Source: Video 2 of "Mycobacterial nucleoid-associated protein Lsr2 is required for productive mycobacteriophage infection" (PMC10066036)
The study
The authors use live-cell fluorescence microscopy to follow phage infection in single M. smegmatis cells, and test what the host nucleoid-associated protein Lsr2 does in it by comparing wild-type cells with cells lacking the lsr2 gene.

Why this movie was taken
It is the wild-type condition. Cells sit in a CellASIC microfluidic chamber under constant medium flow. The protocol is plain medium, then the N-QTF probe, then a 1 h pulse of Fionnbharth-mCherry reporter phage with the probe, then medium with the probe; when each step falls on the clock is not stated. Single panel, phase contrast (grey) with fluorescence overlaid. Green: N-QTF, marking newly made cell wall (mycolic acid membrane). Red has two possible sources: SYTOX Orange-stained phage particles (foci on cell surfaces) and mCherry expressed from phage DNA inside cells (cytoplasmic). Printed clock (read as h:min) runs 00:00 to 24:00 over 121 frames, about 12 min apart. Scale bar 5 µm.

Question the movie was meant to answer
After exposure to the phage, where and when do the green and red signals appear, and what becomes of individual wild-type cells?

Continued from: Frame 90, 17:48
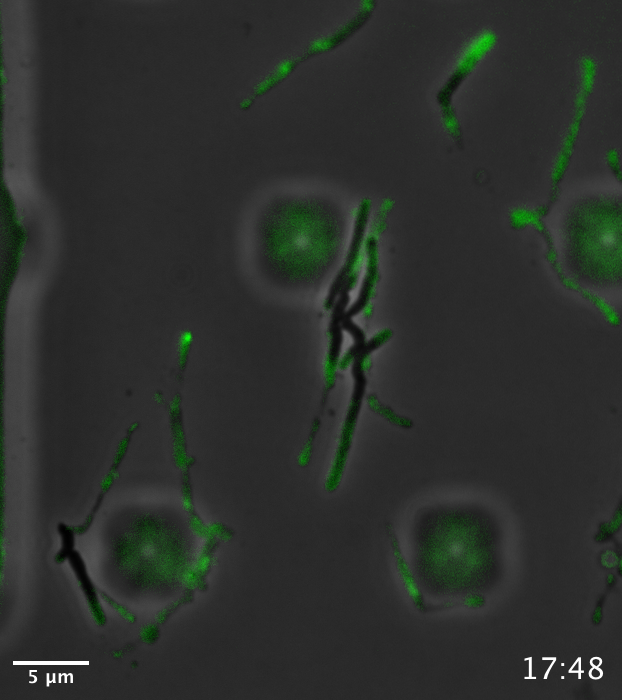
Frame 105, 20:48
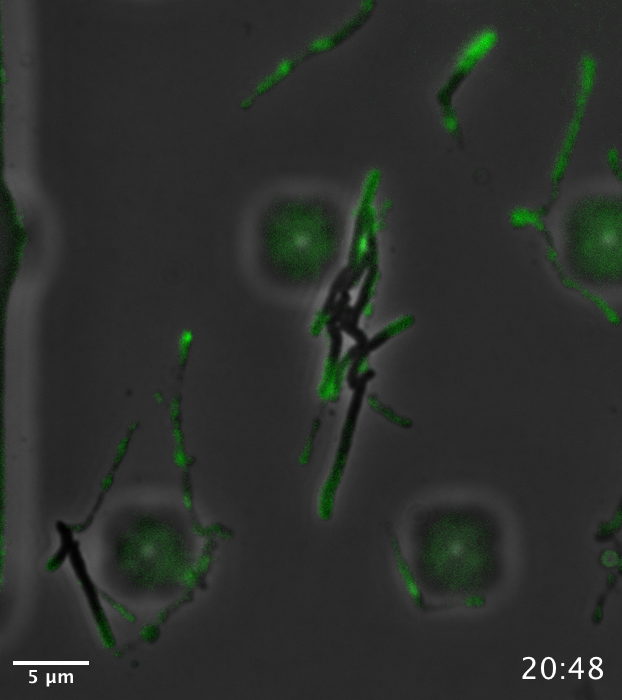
The field now belongs to two surviving lineages, and no compartment develops mCherry or lyses during these 3 h. The central lineage's upper and lower poles and its right branch each advance about 2 µm beneath N-QTF-labelled caps, while older sidewall near the centre stays dark. Between about 19:12 and 19:48 its straight lower arm becomes offset, with a short hook at a new joint: probably a completed division, with the daughters snapping apart. The left-hand survivor's lower pole gains about 1.5 µm, and its side stub lengthens and acquires N-QTF, supporting a new growing pole.

Yet growth then stops in some of these cells. The left-hand side stub stops by about 20:12, and the central lower pole, which had advanced at 0.8 µm/h, slows after 19:48 and stops by 20:24, whereas the right branch and the left-hand lower pole keep going. During the pulse, poles stalled in the same way well before any mCherry. Progeny phage would carry no SYTOX stain, so new adsorption is a possible cause that cannot be seen; crowding or division could also slow a pole. The lack of mCherry therefore does not yet show that infection has ended.

Ghosts remain largely unchanged, and the V-shaped pair's dark daughter keeps fading without growing.

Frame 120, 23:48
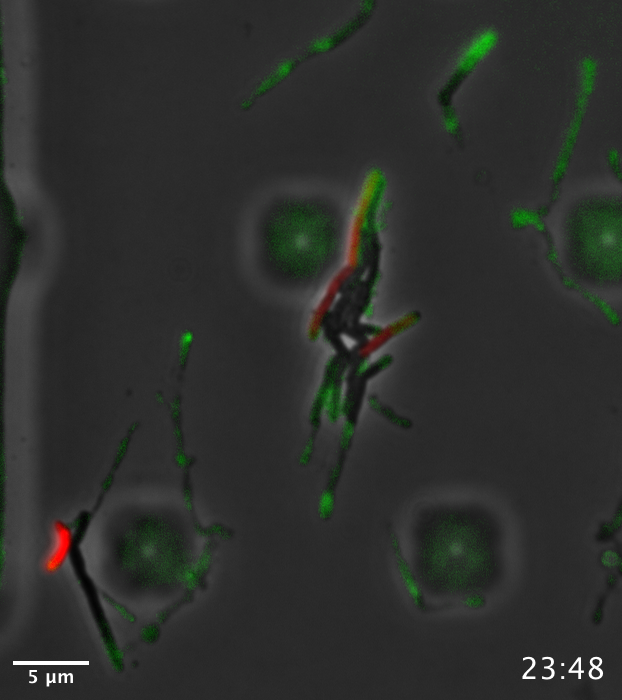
Phage infection has returned in the descendants of both surviving lineages. The left-hand survivor's side daughter shows mCherry by 21:12 and is intense by 22:00. The central lineage's lower arm follows by 21:24–21:36, its upper arm by 22:12, an adjoining left daughter by 22:48 and the right branch by about 23:00. The survivors were therefore not broadly resistant, and their earlier escape was probably chance or poor exposure.

Each reinfected pole had stopped growing 60–85 min before its mCherry showed: the side daughter's by about 20:12, the lower arm's by 20:24, the upper arm's by 20:48 and the right branch's by about 21:48. That repeats the arrest-then-expression order of the original pulse, so unstained progeny, perhaps from lysis upstream or out of view, probably reached these cells at different times from about 20:00. Phage DNA carried silently from the pulse is less likely but not excluded.

The lower arm runs the whole course: mCherry is lost between 23:12 and 23:24, leaving a thin, N-QTF-tipped ghost, about 2 h after expression became visible, while the segment above stays dark. mCherry-negative relatives still elongate: the left-hand sister's lower pole gains roughly 1.5 µm, and a central stub lengthens below the right branch.

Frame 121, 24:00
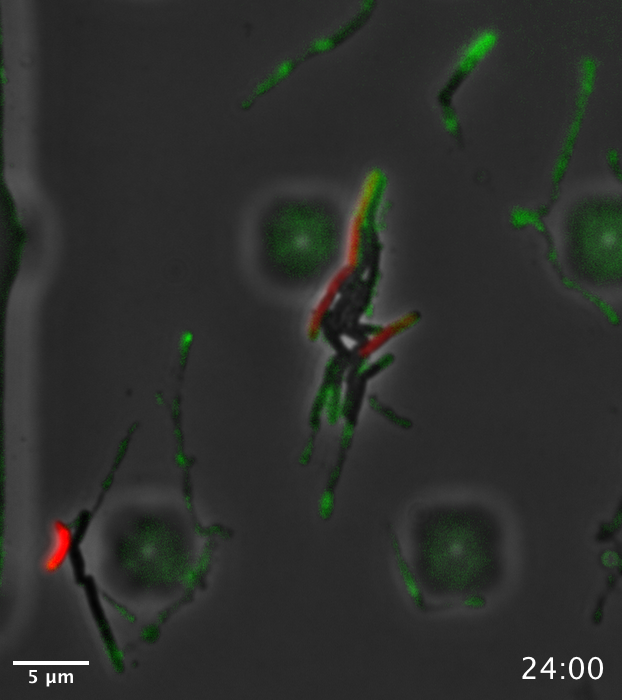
The uninfected left-hand survivor completes a division as the movie ends, right beside a sister full of phage product. Its long, straight, mCherry-negative cell becomes abruptly offset part-way along its length within this single 12 min interval, while its N-QTF-labelled lower pole barely moves. Polar growth is far too slow to produce that step, so the outer wall over a finished septum probably broke on one side and the daughters snapped apart under stored stress, as in the central lineage earlier. The septum itself must have formed beforehand.

The attached sister has now held mCherry for nearly 3 h without lysing, longer than the roughly 2 h course of the central lower arm, again showing variable timing. mCherry persists in the central upper arm, left daughter and right branch, and no new compartment turns positive or lyses. Wild-type cells can therefore be lysed by this phage, but asynchronously: at 24:00, ghosts, expressing cells and dividing negative cells coexist, and the survivors' final fate remains open.

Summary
*M. smegmatis* extends by building envelope near its poles and divides by septation, and the phage exploits this envelope, then the host's expression machinery. Cells were already growing, at about 1–1.5 µm/h in most arms, before N-QTF labelled their tips at 01:12. Stained particles bound from 01:36, mostly on recently labelled envelope, and coated poles slowed from about 01:48 and nearly stopped by 03:00, whether or not they later expressed mCherry. Cytoplasmic mCherry appeared about 70 min after binding (02:48–03:12), and further compartments turned positive through 04:48. Sharp mCherry borders indicate that closed septa separated infections within a chain.

Lysis began by 05:24 and was mostly complete by about 07:12, leaving N-QTF-labelled ghosts; phage endolysins are the probable cause. Stragglers lysed later, including expressing compartments by 14:12, 16:24 and 17:00. One nearly particle-free central compartment never stopped growing, and a second, in the leftmost cell, extended from about 10:30. Their descendants began to stop growing around 20:00, showed mCherry from 21:12, and one lysed by 23:24. At 24:00, ghosts, expressing cells and growing negative cells coexist.

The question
The movie answers this largely, but not completely. N-QTF marks poles, emerging stubs and septa from 01:12, then persists on ghosts. Red foci line the surface from 01:36 and largely fade by about 04:00; diffuse mCherry fills individual compartments from 02:48 (03:12 frame). Most original compartments lyse, chiefly between 05:24 and 07:12 (06:12 frame), usually after expression but sometimes without visible mCherry. Two lineages outlive the first wave (14:48), then become partly infected (24:00). One V-shaped-pair daughter neither grows nor ruptures but slowly fades in phase contrast. The movie cannot show when DNA entered, where the late phage came from, or what Lsr2 does, because that needs the mutant comparison.

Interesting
*Young envelope as landing site.* Strongly N-QTF-labelled stretches carried about 1.4 particles per µm, unlabelled sidewall 0.2 or less, though some labelled stubs stayed bare. New wall may expose receptors. I am confident of the bias, less of its cause. Test: map adsorption against wall age using pulse-chase labelling, with polar growth blocked or redirected.

*Growth arrest as the first sign of infection.* Coated poles stalled before expression in the first wave, and in the second wave poles stopped 60–85 min before mCherry, while the particle-poor stub kept growing. I am confident of the order; the cause is a guess. Test: compare intact phage with particles that bind but cannot deliver DNA.

*Septa as infection barriers.* Neighbouring compartments expressed and lysed independently, so division could shelter part of a chain. I am confident of independent timing, moderately so that closed septa explain it. Test: check septum closure by photobleaching a cytoplasmic protein, then infect.

*Two-step death.* Several compartments lost mCherry about 12 min before collapsing: the upper-right joint segment was empty at 05:36 and pale by 05:48, the V-shaped pair's daughter at 06:12 and 06:24. Membrane leakage may precede wall failure; the sequence is clear there, the mechanism a guess. Test: image every few seconds with a membrane-potential dye, using phages lacking holin, LysA or LysB.

